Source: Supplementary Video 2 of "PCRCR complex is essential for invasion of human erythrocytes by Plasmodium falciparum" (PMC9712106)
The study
The authors examine parasite proteins, including PfPTRAMP, PfCSS and PfRh5, in the encounter between merozoites (the released blood-stage parasites) and human erythrocytes. They use inducible gene deletion, nanobodies and live lattice light-sheet microscopy.

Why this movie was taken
It shows the treated condition for one line, 3D7-PTRAMPiKO, grown with rapamycin to delete the pfptramp gene; a companion movie shows the same line without rapamycin. Purified late-stage parasites were added to settled erythrocytes at 36 °C. Cyan/blue: parasites, stained with Mitotracker Red CMXRos. Magenta/purple: erythrocyte membrane, stained with Di-4-ANEPPDHQ. Yellow: Fluo-4 AM loaded into the erythrocytes, a calcium indicator that brightens when calcium rises. Single panel, a rendered view of 3D data. The printed clock runs from 0:00.000 to 8:19.840, read as minutes:seconds. Scale bar 3 µm. The identity of the larger cyan masses is not stated.

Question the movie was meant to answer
How do merozoites without PfPTRAMP behave around erythrocytes, and what, if anything, happens to the erythrocyte's shape and calcium signal?

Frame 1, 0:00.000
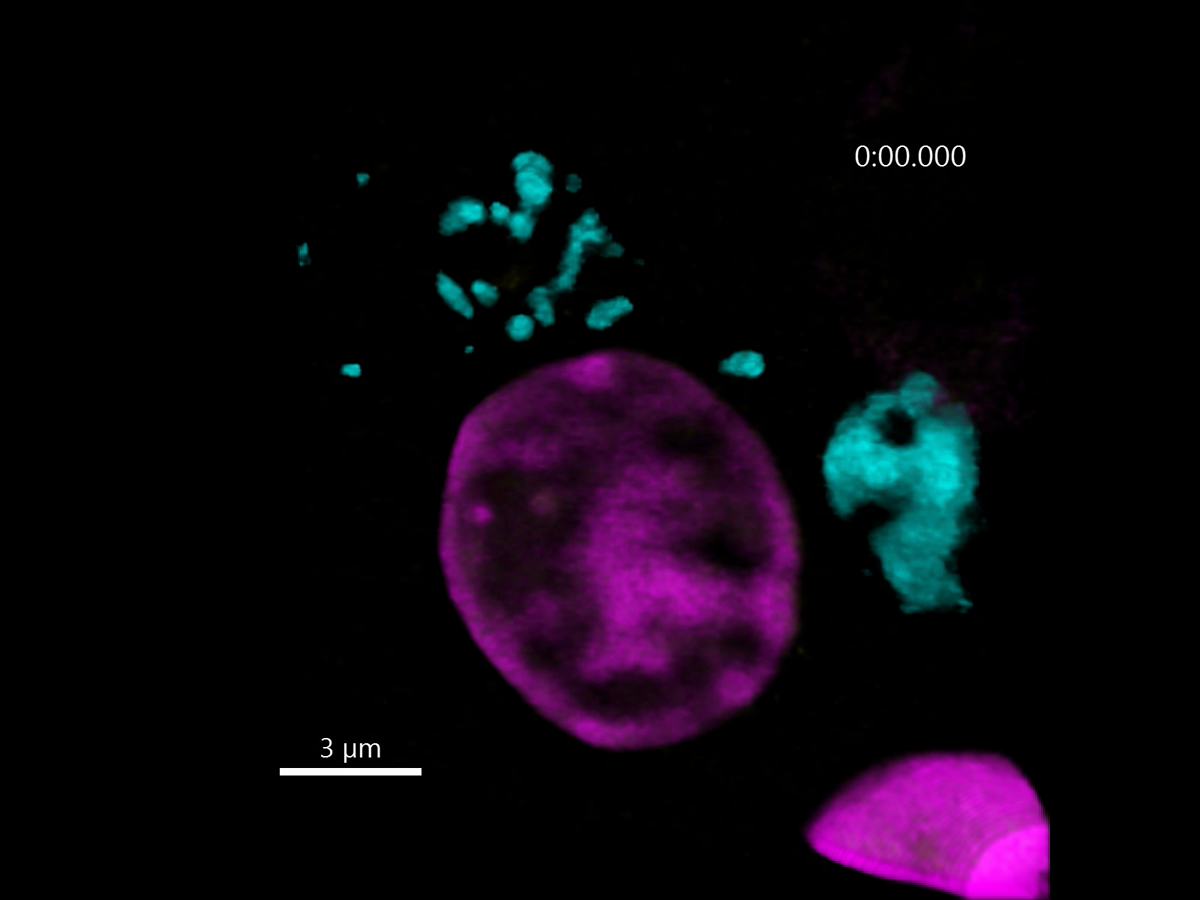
The system is the brief encounter between *P. falciparum* merozoites and the human erythrocytes they must enter to replicate. In normal invasion, known from other work (PMC4344246), a merozoite attaches and deforms the erythrocyte membrane, turns its apical end to the surface, and discharges adhesins. PfRh5 then engages basigin, a step associated with a point-like calcium signal at the contact, before a tight junction forms and an actin-myosin motor drives entry. The erythrocyte often turns spiky (echinocytosis) afterwards. Deleting *pfptramp* asks which of these steps fail, with membrane shape reporting deformation and Fluo-4 reporting calcium.

At this moment the main erythrocyte appears unperturbed: its outline is smooth, about 8-9 µm across, and Fluo-4 is faint and spread through the cell, with no bright point. Beside it, a loose group of Mitotracker-stained bodies about 4 µm across is probably a brood of merozoites about to leave a schizont or just released; one frame cannot say which. Mitotracker accumulates in the mitochondrion, so each body may understate its cell's size. A few bodies lie apart, one close to the erythrocyte's shoulder without evident indentation. The larger parasite-stained mass may be an unruptured schizont or remnant, but remains unidentified. A bright second erythrocyte off the main cell's lower end is only partly in view, and the membrane of a third, dim one is just detectable beyond the larger mass. No invasion step is visible yet.

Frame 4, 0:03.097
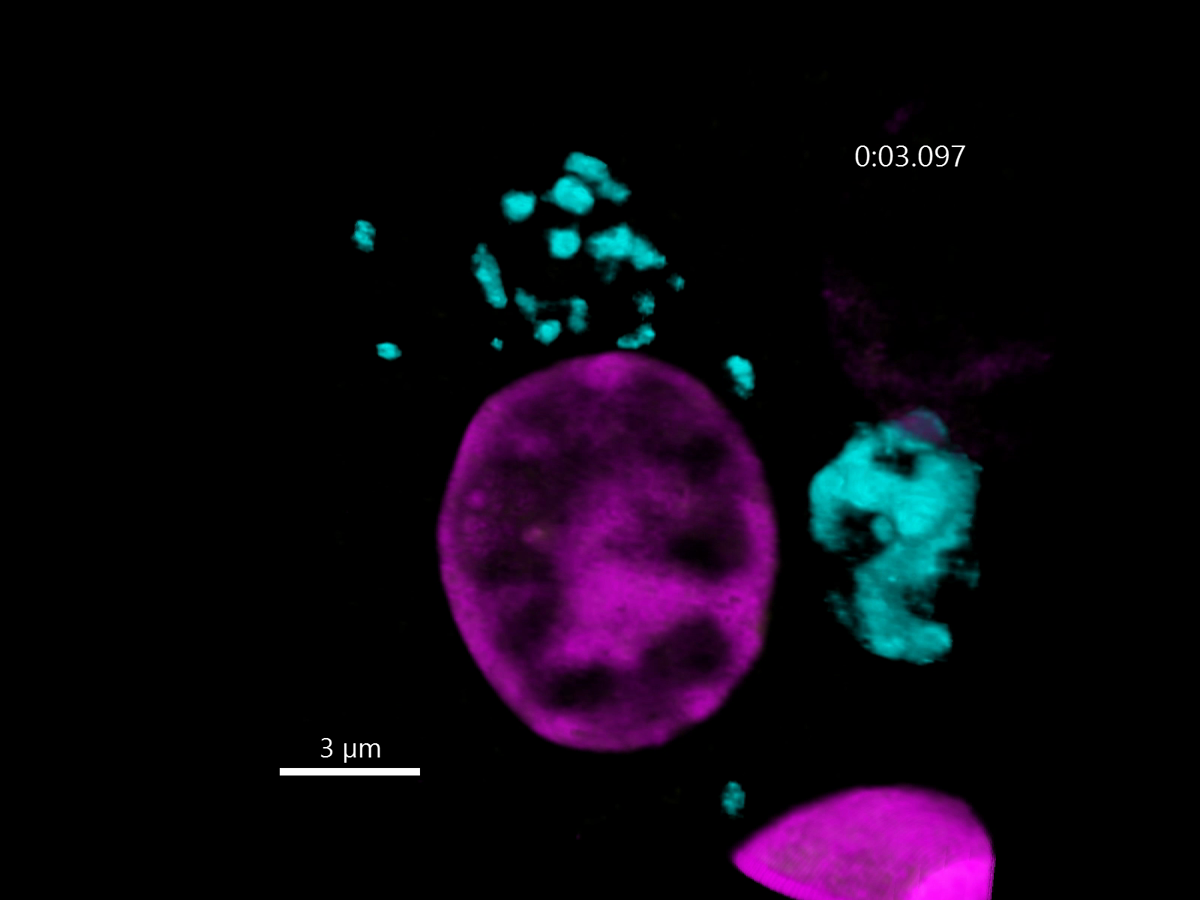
The parasites are moving, but the erythrocytes do not yet respond. For the first two seconds the Mitotracker-stained bodies keep the same arrangement while the rendered view turns; by 0:03.097 they have reshuffled relative to one another, so at least part of this change is real movement. The group still occupies a patch about 4 µm across. That would suit merozoites jostling just after egress, or still held loosely together by schizont remnants, and it does not settle which.

The lone body at the main erythrocyte's shoulder has changed orientation and appears closer to the membrane, while another body comes into view near the second erythrocyte. Either could be a first contact, though overlap in projection can mimic touching. The main erythrocyte keeps a smooth rim with no dent. Its faint, cell-wide Fluo-4 dims by about half, already while the arrangement is unchanged, so this is probably a change of display range rather than falling calcium; no local signal appears. The larger mass has a more ragged outline, but this does not identify it.

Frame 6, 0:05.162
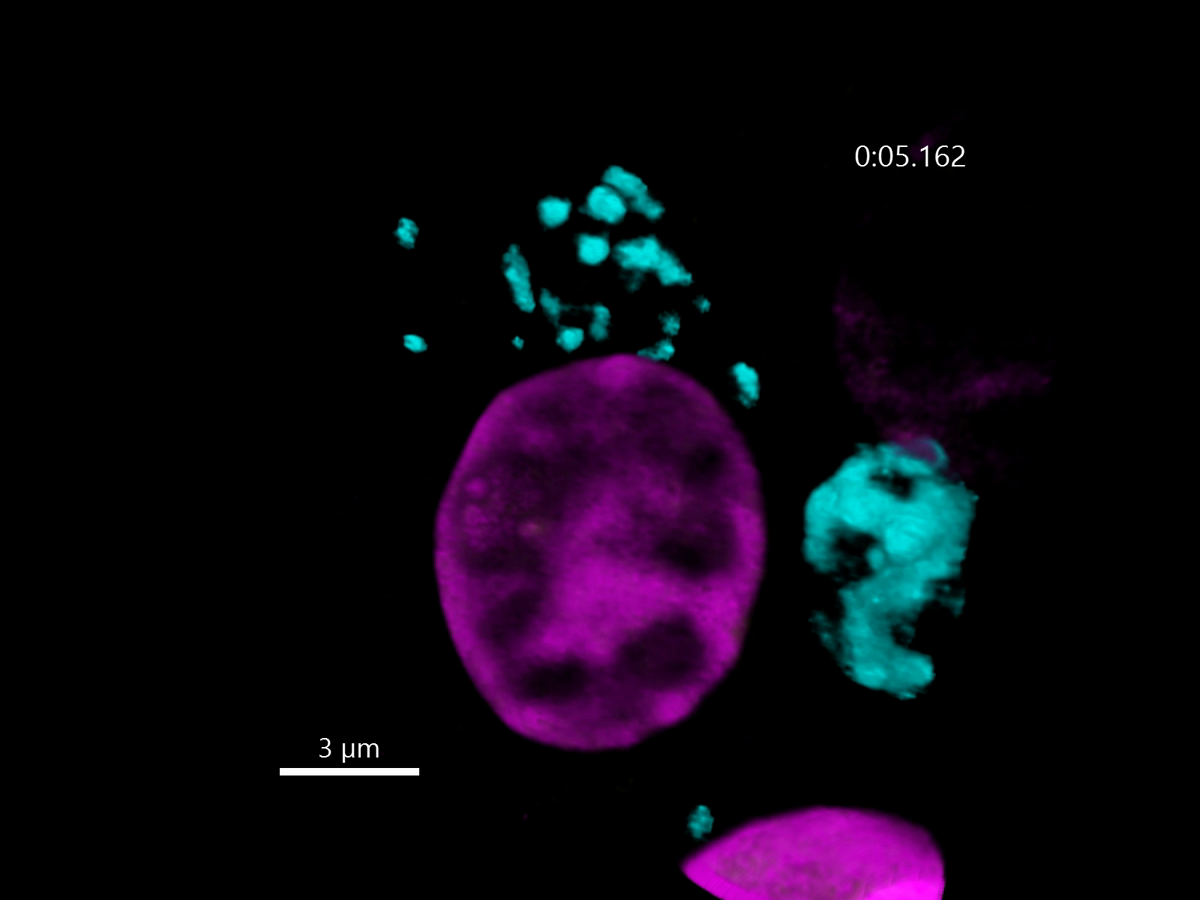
Neither parasites nor erythrocytes visibly change over these two seconds. Every Mitotracker-stained body keeps its shape and its place in the group, and the larger mass keeps the same gaps and ragged edges, while everything shifts together as the view turns. Free merozoites, about a micrometre across, should jostle and tumble noticeably in this time, so the perfect stillness probably means one recorded volume is being redrawn from new angles. It is therefore not evidence that the brood is tethered or has lost movement without PfPTRAMP.

The turning view also changes apparent contacts: a body at the group's lower edge now overlaps the main erythrocyte's rim, and the body near the second erythrocyte sits differently against its tip, with no sign that either has moved. The closer approach at the shoulder suggested earlier is equally uncertain. The main erythrocyte's membrane remains undented. Its diffuse Fluo-4 fades further within this one redrawn volume, which confirms a display change; from here a weak calcium signal could fall below what is shown. No host response has begun.

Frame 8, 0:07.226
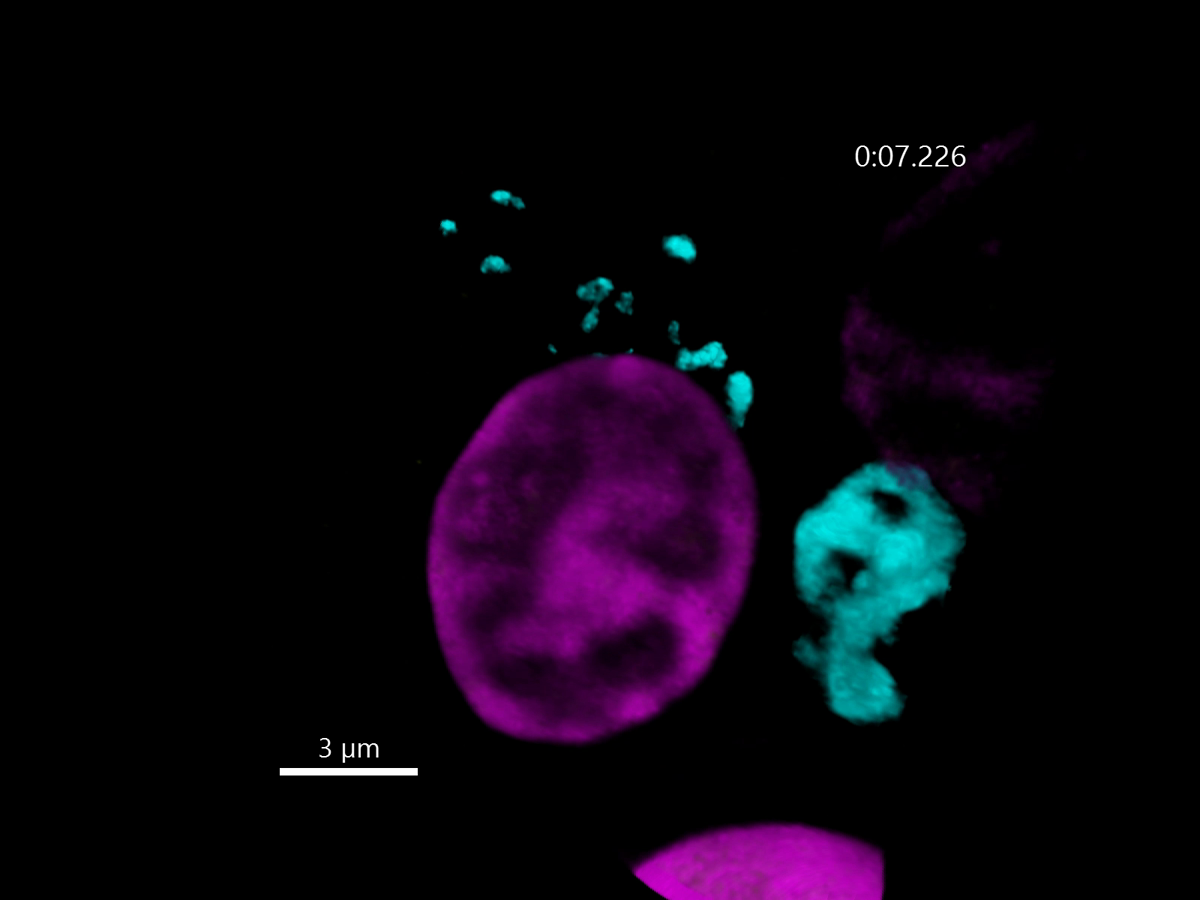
The clustered parasites are dispersing, which fits merozoites scattering just after egress. The compact group breaks up in one step at 0:06.194, leaving fewer, smaller Mitotracker-stained bodies spread more widely above the main erythrocyte. The arrangement then holds to 0:07.226, so a new volume probably appears only every three seconds or so, supporting the earlier view that the stillness was redrawing. If these are merozoites, they are not firmly bound together. The missing bodies, including the one near the second erythrocyte, may have drifted out of the imaged volume. Rupture itself is not seen, and fluid motion could also scatter them.

Two bodies now lie along the main erythrocyte's shoulder, one drawn out beside its rim. These are candidate contacts, but a merozoite moving during the scan can also look stretched. The membrane stays smooth and no local Fluo-4 signal appears, so no deformation or calcium response has followed. The larger mass has changed at its lower lobe, without revealing what it is.

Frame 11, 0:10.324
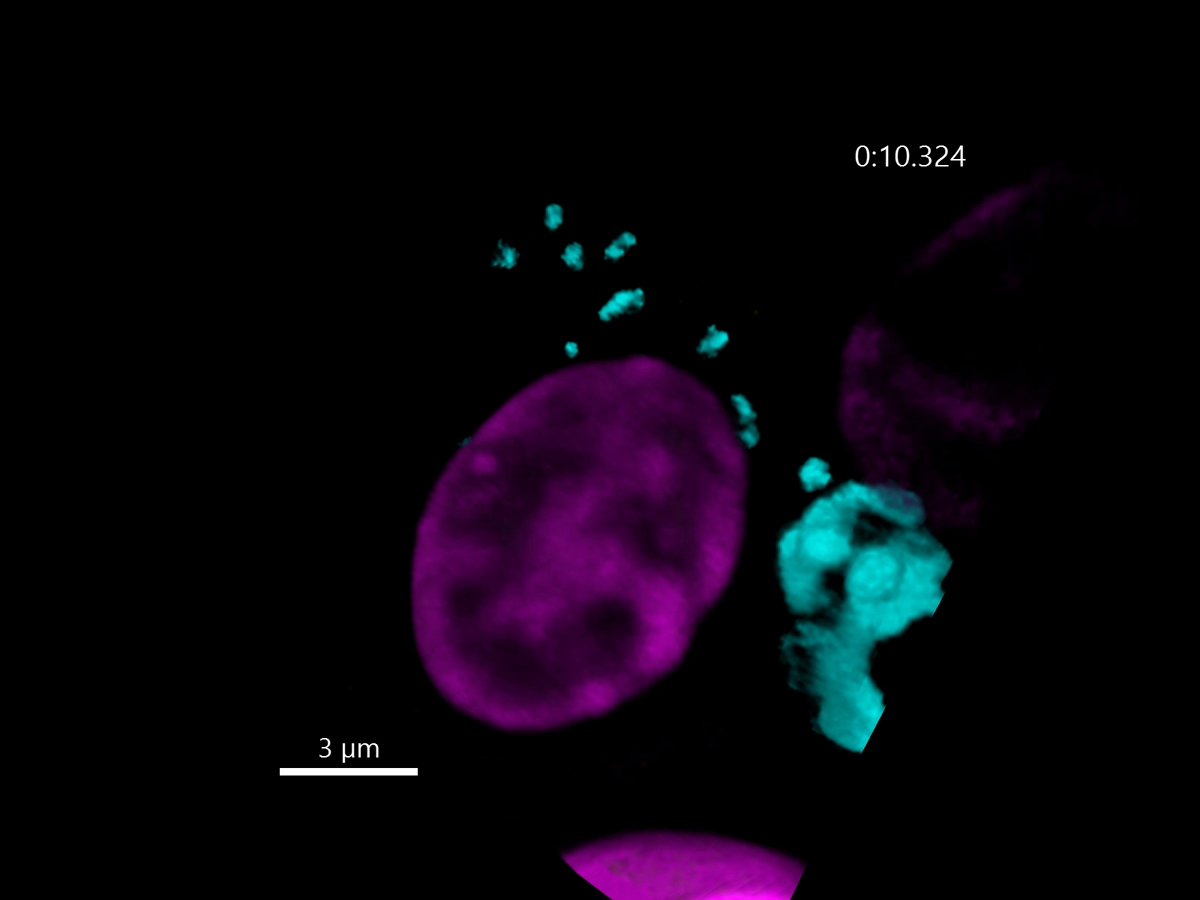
The parasites keep rearranging around an erythrocyte that still shows no clear response. The Mitotracker-stained bodies change together at 0:09.291, again about three seconds after the last change, and they remain separate and scattered, as freed merozoites would. At that spacing individuals cannot be followed securely, nor can swimming-like or gliding movement be told from drift.

A body at the main erythrocyte's shoulder is seen in both volumes, now as two small lobes close to the rim. It may be one merozoite that has stayed attached and turned, or different cells passing by. The membrane beside it is not indented and Fluo-4 does not rise. The erythrocyte's lower flank, facing the larger mass, is slightly uneven, but no small parasite body sits there, so tilt or ordinary membrane fluctuation explains it as well as deformation.

The larger mass now shows two rounded lumps just over 1 µm across, possibly merozoites retained in a schizont, though still unproven. Its straight-cut edges mark the limit of the imaged volume, not rupture.

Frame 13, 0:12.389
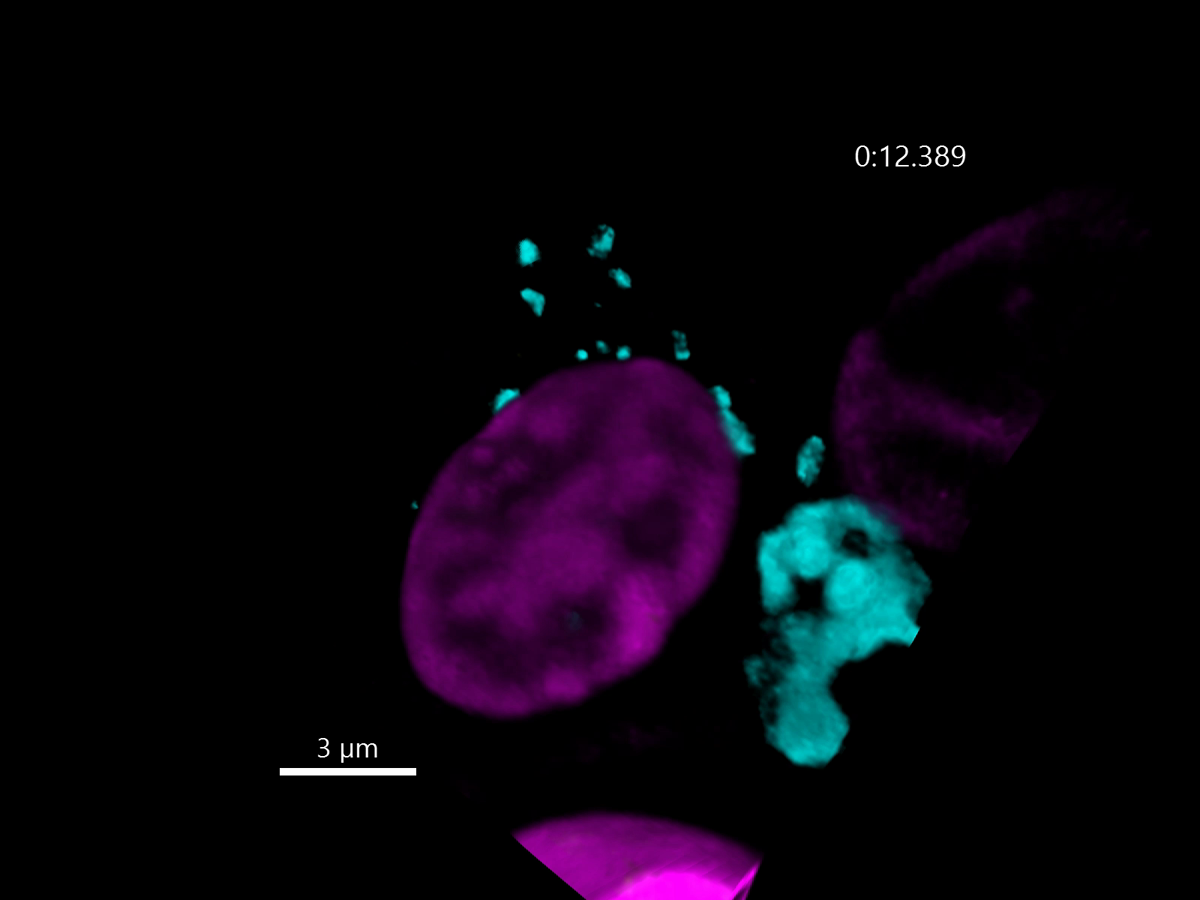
More parasites now lie against the main erythrocyte, so attachment looks increasingly likely, although the host cell does not clearly react. In the new volume at 0:12.389, Mitotracker-stained bodies sit at or just above the rim on both shoulders and across the crown. Stain at the shoulder nearer the larger mass has now persisted through three volumes, about 6 s, and forms two abutting pieces along the membrane. That favours one or two adhering merozoites over chance passage, though replacement between volumes remains possible.

In normal invasion, membrane wrapping often follows attachment within seconds. Here the opposite shoulder is slightly flattened beside a newly visible body, but the turning view could produce this. Fluo-4 still shows no rise. It is too early to attribute either absence to PfPTRAMP loss.

The larger mass keeps its two round lumps, and its lower lobe now ends in a complete rounded edge, having been cut off before by the volume limit. Its identity remains open.

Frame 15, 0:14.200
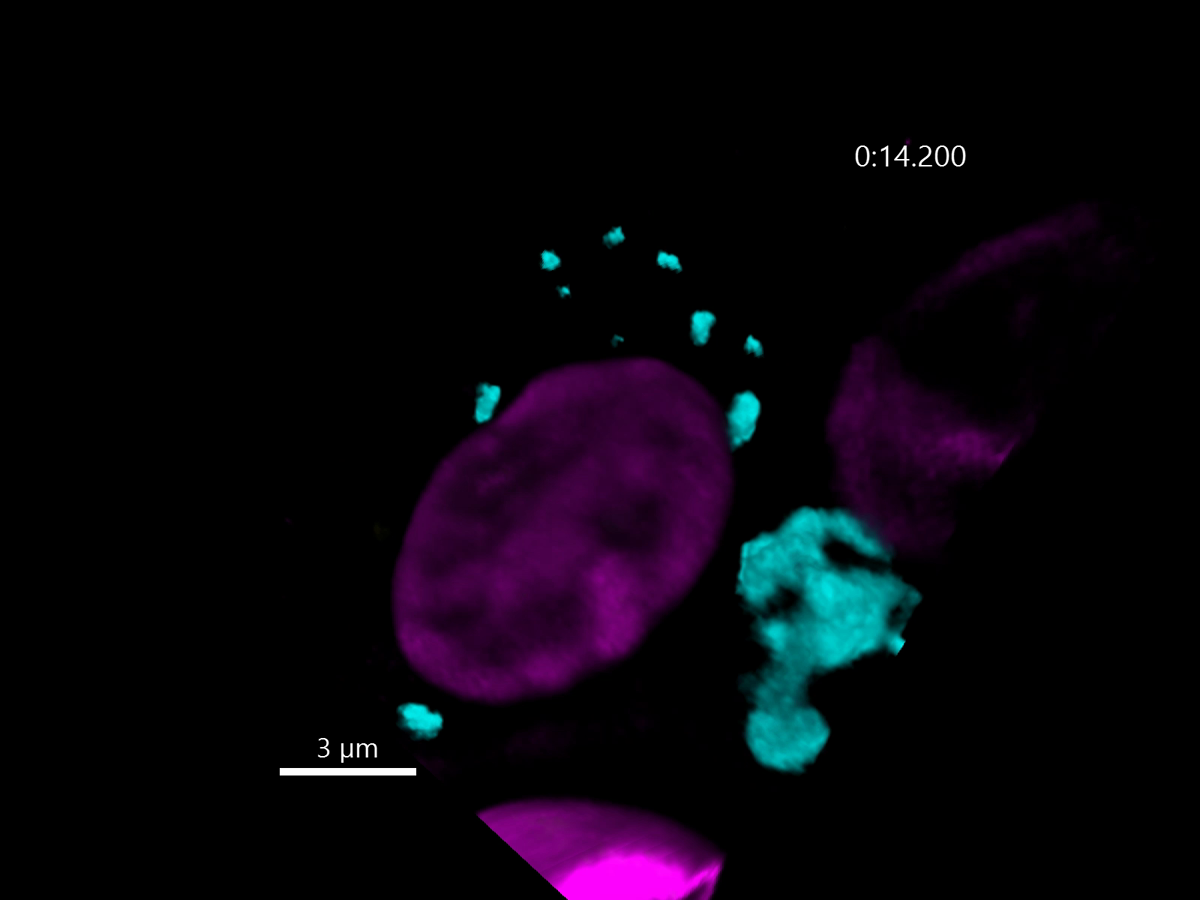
The merozoites' contacts with the main erythrocyte are still changing, and most look brief. In the new volume at 0:14.200, the small bodies at its crown are mostly gone and others form a loose arc 1-3 µm away. This weakens my suggestion that attachment was increasing there; they may only have been passing or overlapping in projection. Another body now lies near the erythrocyte's lower end.

The two shoulders remain occupied. Beside the larger mass, one compact body replaces the two abutting pieces and still meets the rim, as a reoriented merozoite or a different one would. At the opposite shoulder, the earlier flattening persists as a shallow concavity, with a body just off it. This is the best candidate for weak deformation so far, but the erythrocyte's own contour could explain it. Fluo-4 shows no rise.

The larger mass has lost its two distinct lumps and its gaps have reshaped, so retained merozoites are less convincing. The changes up to this one fit regular volumes about 2.8 s apart.

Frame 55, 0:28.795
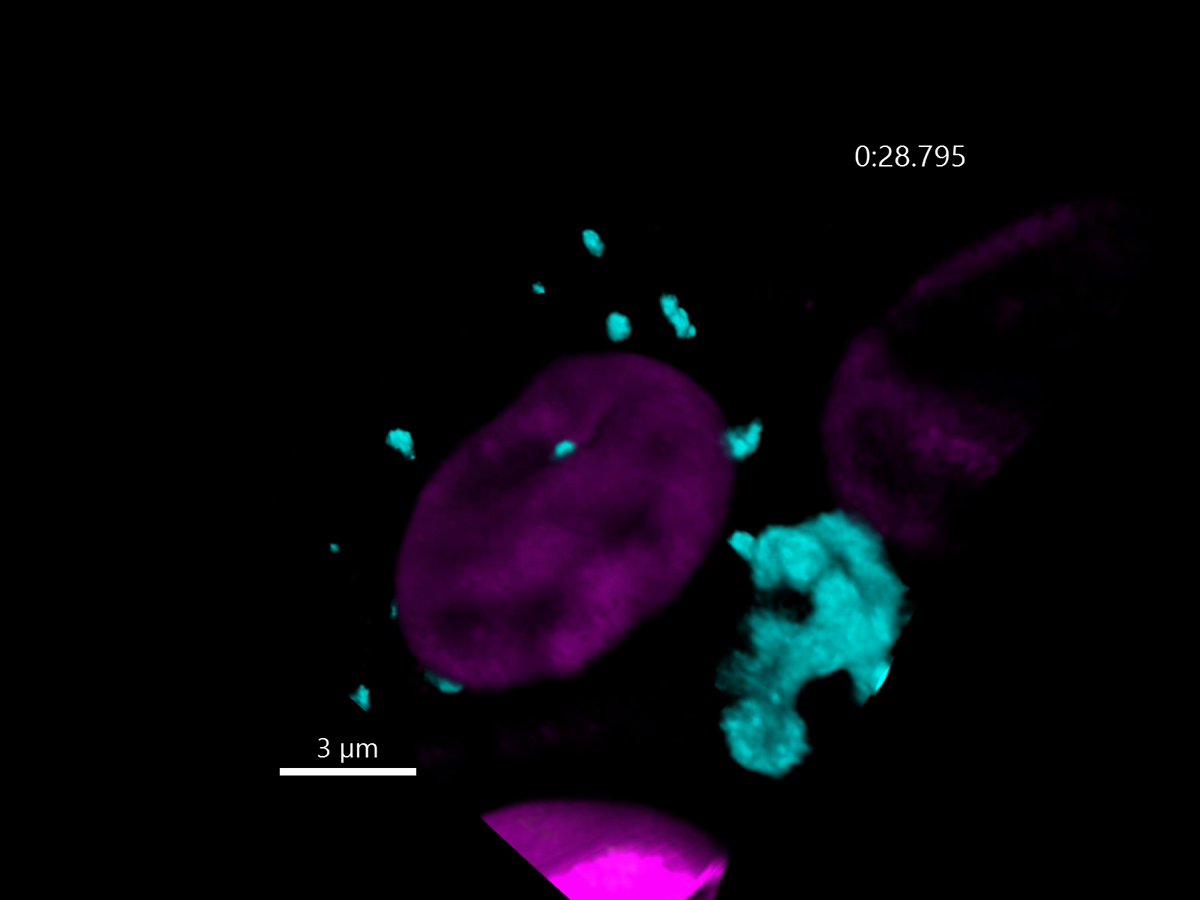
The main erythrocyte now deforms around a merozoite, the first clear host response. A faint crease crosses its crown by 0:17.487. By 0:20.314 it is a curved fold with a Mitotracker-stained body in it, and by 0:23.141 the membrane bulges on either side of a notch. At 0:25.968 the bulge has already subsided, and by 0:28.795 the outline is smooth, leaving a shallower crease and less of the body visible. The neighbouring erythrocytes keep their shapes and the view is nearly steady, so this is not a tilt effect.

In wild-type invasion, adhesins gripping the surface and the parasite's actin-myosin motor produce such folding before PfRh5 acts, and the phase before entry averages 9-13 s (PMC4344246). The strongest folding here lasts about as long. If this merozoite lacks PfPTRAMP, it can still probably attach and deform its host. The folding has eased without a visible Fluo-4 rise. The body's partial disappearance does not show entry; membrane may hide it.

Stain persists at the shoulder nearer the larger mass, still changing shape. The opposite body has moved off while the shoulder stays concave, weakening my earlier suggestion that it caused that hollow.

